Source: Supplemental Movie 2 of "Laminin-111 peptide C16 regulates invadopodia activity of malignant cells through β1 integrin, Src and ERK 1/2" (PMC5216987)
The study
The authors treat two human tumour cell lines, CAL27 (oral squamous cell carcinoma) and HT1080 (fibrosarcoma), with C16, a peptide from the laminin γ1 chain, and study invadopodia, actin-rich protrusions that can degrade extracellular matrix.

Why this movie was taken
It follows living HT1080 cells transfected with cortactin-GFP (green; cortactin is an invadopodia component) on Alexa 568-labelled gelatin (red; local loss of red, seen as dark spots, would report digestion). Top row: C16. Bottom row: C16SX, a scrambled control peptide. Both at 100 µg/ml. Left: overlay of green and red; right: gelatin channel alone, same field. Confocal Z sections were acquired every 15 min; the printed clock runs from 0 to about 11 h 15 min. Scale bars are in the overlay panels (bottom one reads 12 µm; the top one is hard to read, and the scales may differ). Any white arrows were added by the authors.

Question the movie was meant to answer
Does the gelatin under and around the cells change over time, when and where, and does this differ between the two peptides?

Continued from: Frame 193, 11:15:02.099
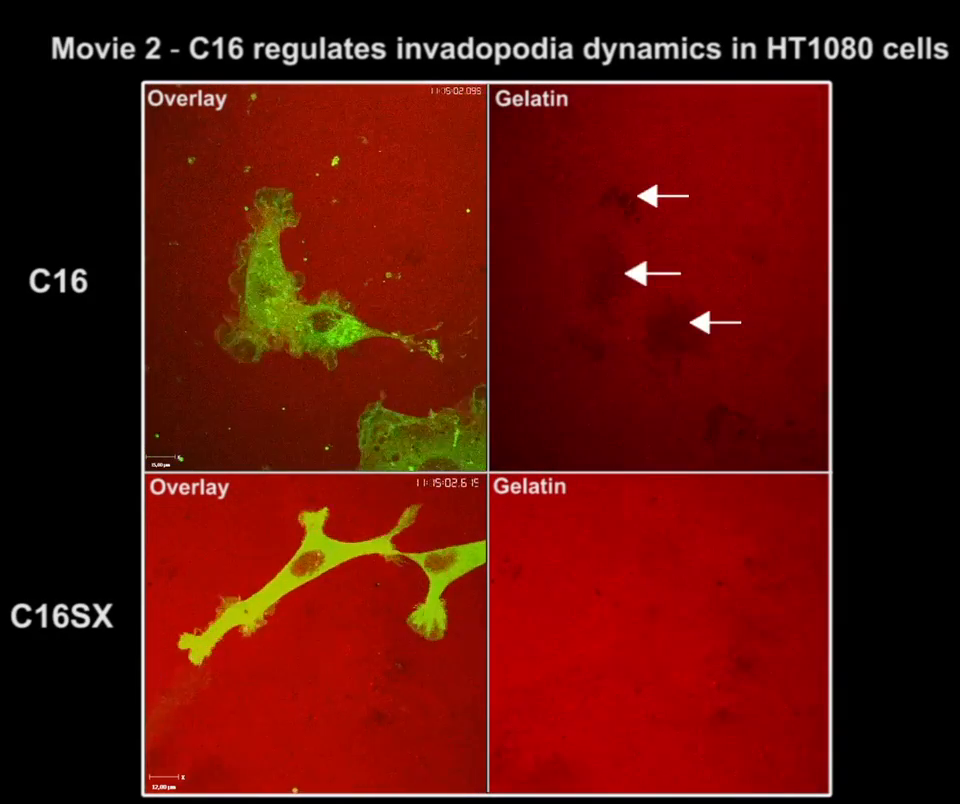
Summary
HT1080 cells grip the gelatin and remodel cortactin-rich edges, probably through Arp2/3-driven protrusion balanced by actomyosin contraction. For the first hour, cells in both conditions cycle ruffles with little net travel and no visible digestion. By 1:30 both followed cells round up. The C16 cell then probably divides (a second body appears at 2:15), and two nucleus-containing bodies stay linked by a neck. The C16SX cell probably divides too: its nucleus returns at about half its former area and a second nucleus is seen by 3:30, though a neighbour entering the field is possible. This pair parts by 4:30, and the near cell crawls about 25 µm by 5:15, then becomes tripolar and moves on intermittently. The C16 daughters stay near their starting place, lose contact intermittently from 8:45, stand about 7 µm apart at 10:30 and touch again by 11:15. Under the sister's body gelatin dims from about 5:45; patches follow under the upper daughter and a neighbour and deepen until at least 10:00–10:30, probably through invadopodial proteolysis. Gelatin vacated by the C16SX cell looks intact.

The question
Yes for change over time, only partly for the peptide comparison. Until 5:00 gelatin under labelled cells matches cell-free gelatin in both conditions. C16 then loses signal under its cells: about 3% on average by 6:00, 6% by 8:00 and 11% by 11:00, reaching about 25% under the sister's body. Gelatin under the bright C16SX cells never falls below its surroundings. The C16SX layer is not loss-free, however: two small spots covered by no bright cell emerge from about 5:00 and reach about 15%, close to the roughly 20% under the C16 distal ruffle. A dim cell lay beside them until 2:45, so unlabelled or dimly expressing cells may be responsible; uneven coating alone would not deepen. The contrast between labelled cells fits C16 promoting digestion, but one field per condition, unequal baselines, focus changes and unequal residence time limit it. Cells still cover the C16 patches, and invadopodia themselves were never resolved.

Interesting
1. The C16 losses appear nearly four hours after the probable division. Invadopodia may have to be rebuilt after mitosis; in other mesenchymal-type cancer cells, degradation occurs mainly in G1 [PMC13105138]. Against a strict link, the neighbour loses gelatin without visibly dividing, and in a companion movie a single C16-treated HT1080 cell has patches by 3:15. The order is fairly certain, the link speculative. Cell-cycle reporters with faster gelatin imaging would test it.

2. The C16 daughters stay put while the C16SX cell travels farther. Longer residence alone could concentrate digestion, or C16 could strengthen adhesion. Confidence is low with so few cells. Tracking many cells and normalising gelatin loss to contact time, with and without integrin β1 blockade, would separate these.

3. The most punctate loss underlies a distal ruffle, while the body patches are broader. Proteases may be delivered to the protruding end. Simple shading by thick bodies is unlikely: cortactin over the sister and upper-daughter bodies stays nearly steady while the gelatin dims, and the rounded cell at 1:30–2:00 dims nothing. Confidence is moderate for the pattern and low for the cause. Imaging MT1-MMP with cortactin in TIRF, adding an MMP inhibitor, and re-imaging the gelatin after removing the cells would distinguish them.

